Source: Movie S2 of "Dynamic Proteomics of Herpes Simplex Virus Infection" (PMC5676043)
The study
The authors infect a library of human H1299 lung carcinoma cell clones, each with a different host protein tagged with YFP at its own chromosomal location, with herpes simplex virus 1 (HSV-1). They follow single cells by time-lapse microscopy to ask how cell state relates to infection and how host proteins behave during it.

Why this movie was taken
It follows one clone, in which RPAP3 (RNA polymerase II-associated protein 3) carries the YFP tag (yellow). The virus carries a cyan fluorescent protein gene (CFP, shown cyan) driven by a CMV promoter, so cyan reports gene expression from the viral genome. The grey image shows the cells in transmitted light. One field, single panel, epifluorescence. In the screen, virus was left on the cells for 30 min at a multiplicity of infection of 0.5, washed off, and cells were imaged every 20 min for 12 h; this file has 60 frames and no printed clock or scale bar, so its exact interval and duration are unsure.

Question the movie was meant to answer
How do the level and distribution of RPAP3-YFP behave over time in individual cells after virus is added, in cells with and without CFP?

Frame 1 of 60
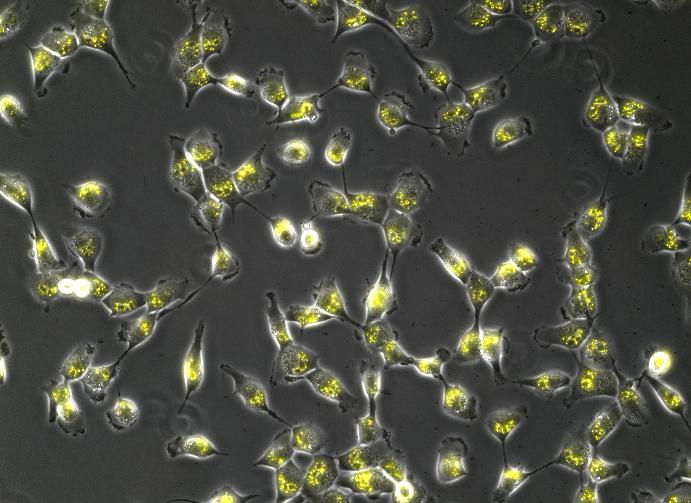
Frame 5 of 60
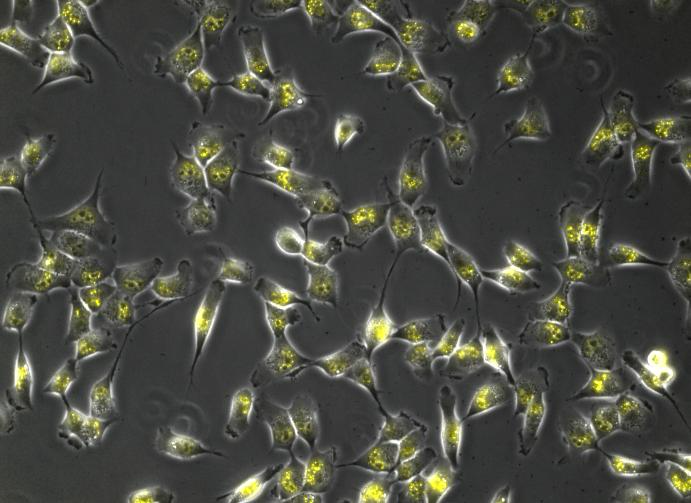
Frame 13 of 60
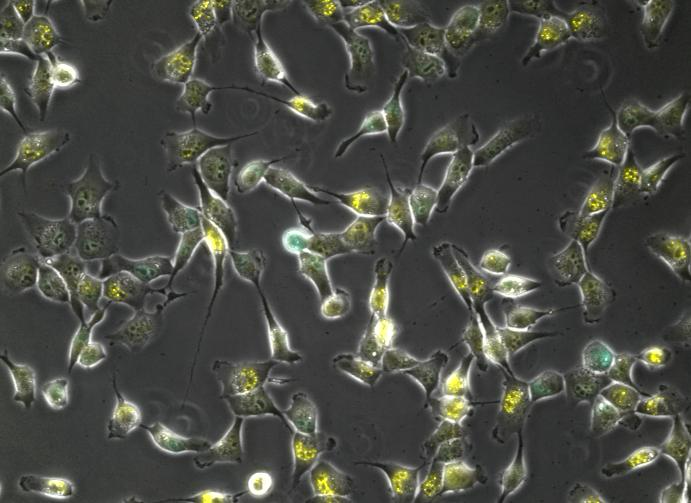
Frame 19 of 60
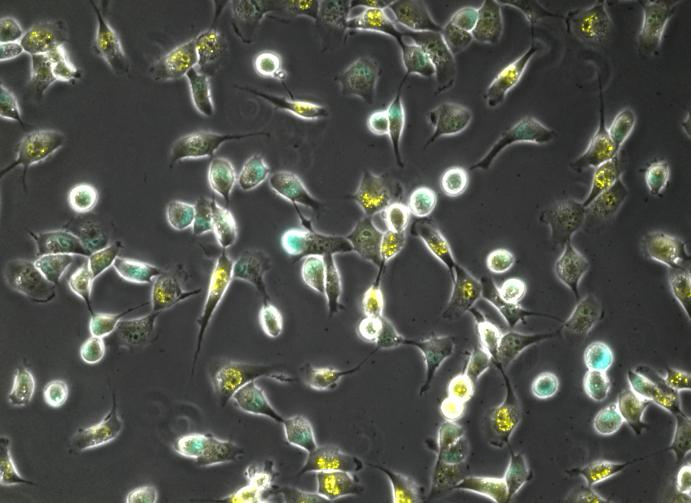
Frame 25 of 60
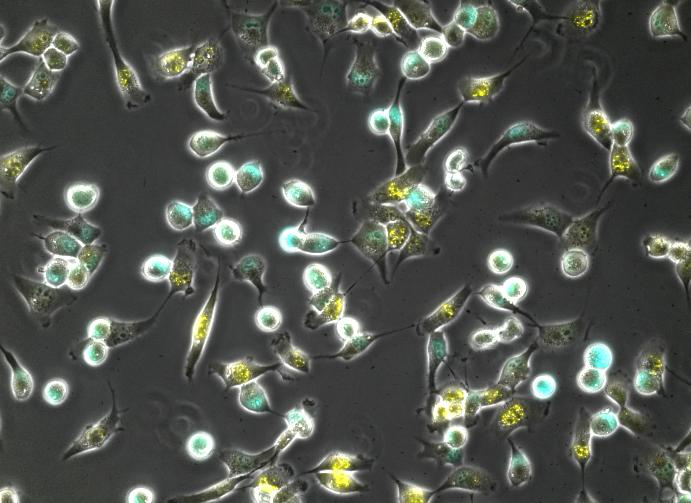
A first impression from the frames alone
RPAP3-YFP loss precedes detectable viral reporter expression. Seen, from the notes' measurements: 35 of 38 tracked cells halve their central RPAP3-YFP before CFP is detectable, by a median of six frames, and about 40 low cells were still CFP-negative at frame 13. Known: fluorescent-protein maturation and detection delay make CFP late. Inference: RPAP3 may respond to an incoming virion component or immediate-early protein, making its loss an earlier infection readout than CFP. The lead may be partly or wholly reporter delay.

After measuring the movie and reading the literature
Host protein RPAP3 fades before viral reporter appears
In one movie of herpes-infected cells, the host protein RPAP3 starts to fade before the virus's fluorescent reporter is visible in most tracked cells, as the source paper already states, but the size of the head start depends on how faint a reporter signal is counted.

RPAP3-YFP begins as bright nuclear foci. In cells that become infected it fades to a dim, diffuse residue, and cyan from the viral genome is seen afterwards. This is real, and the source paper already says it: RPAP3 falls "beginning at time zero and preceding CFP expression", with a cell at 3 h in Fig 6B that has lost most RPAP3 and shows little or no cyan.

The tests that would settle the mechanism cannot be run on these files: no mock, drug-treated or mutant-virus movie is supplied, and no immediate-early protein is imaged live. I can check only order and timing, in one field.

Among 47 tracked cells that turned cyan by frame 35, RPAP3 had lost a quarter before cyan in 42 to 46, for cyan thresholds of 3 to 6 grey levels. For loss of half, the answer depends on the threshold: 42 of 45 lead at 10, 40 of 47 at 6, 37 of 47 at 4, but only 22 of 47 at 3, with 17 following. The reported six-frame head start is thus a property of a strict threshold. Cyan also seems to rise faintly six frames before it crosses 6, when RPAP3 is near half; perhaps a third of that rise is display cross-talk.

All cells also dim together between frames 4 and 5, including those that stay cyan-negative and then recover. Correcting for this, in part, leaves the order as it was. Cyan-negative cells mostly keep RPAP3 to frame 40, so bleaching is excluded as the cause, though two of 23 were below half at frame 25.

SUMO2 in Movie S1 behaves differently: half-loss follows cyan in 25 of 32 cells. Reporter delay alone therefore does not set the order. But SUMO2's first 25% loss is mixed (13 lead, 4 tie, 18 follow at threshold 4), and the clones differ in brightness and extent of fall, so I claim a difference at half-loss only.

On cause, the paper goes further than the first reader: two viruses lacking ICP0 do not produce the loss (Fig 6F, Fig S3). This favours ICP0 over a purely non-ICP0 virion component. Whether that ICP0 is incoming or new is untested; RPAP3 in infected cells is hardly lower in frames 1 to 4. Fig 7A shows SLTM foci ahead of visible cyan too.

Nearest paper: the source, PMC5676043. What is left is per-cell timing and its threshold dependence, of modest interest.

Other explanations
1. Reporter maturation and detection delay explains all of the lead: about 0.3 (it overlaps the main explanation; it is about size, not cause). For: median lead 0 at threshold 3 for half-loss; 0.8 frame by extrapolation. Against: 25% loss leads in 42 of 47 even at threshold 3; extrapolated lead 4.0 frames. mTurquoise2 maturation time is established knowledge, not measured here.
2. Incoming virion component (including virion ICP0) acts before new viral expression: about 0.1. For: paper says loss begins at time zero. Against: in this movie CFP+ cells are at 0.98 and 0.94 at frames 3 and 4, close to CFP- (0.98, 1.03); a non-ICP0 virion part alone is opposed by the ICP0 mutants. Not tested directly.
3. vhs or general shutoff alone: below 0.05, from the ICP0 mutants; no vhs mutant examined.
4. Bleaching, focus or display artefact for the whole effect: below 0.05. CFP- tracks are flat. The frame 4-5 step is real but partial, and order survives partial correction.
5. Dimming also in uninfected cells: below 0.05; only same-field CFP- cells, not mock, are available.

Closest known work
PMC5676043 (opened; source and nearest): same movie, same stated order, plus the ICP0 test. Left as new here: only per-cell lags, threshold dependence, and the SUMO2 order on the same scale; the paper itself gives SUMO2 onset at about 2 h and RPAP3 at time zero.
PMC4511656 (opened, passages): several proteins fall within 3 to 6 h of HSV-1 infection by blot; population level; no RPAP3 passage returned.
PMC7539533 (opened, passages): time-course proteomics, bulk; no RPAP3 passage returned.
PMC7303953 (opened, passages): ICP0 substrate review citing the source; no RPAP3 passage returned.
PMC7326776 (opened, passages): live single-cell ICP4-YFP; no host protein.
PMC5750403 (opened, passages): commentary on the source; no RPAP3 passage returned.
PMC10892140 (abstract only): says ICP4 and ICP0 enter with the genome.

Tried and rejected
First linking pass: only 21 long tracks; replaced. Shorter lag in late losers: only 4 tracks, one mis-dated or mis-tracked, others beside bright CFP cells; dropped. Foci measure for S3 and S4: called 156 of 230 and 66 of 77 objects positive at frame 1, discarded; by eye S3 has many foci-bearing nuclei without cyan at frame 13, not counted. Subtracting the CFP- trend: order unchanged. Cross-talk check: weak, can account for about a third of the faint early CFP rise. Interval about 20 min per frame from a rough match of the mean decline to Fig 6D; lags are therefore kept in frames.

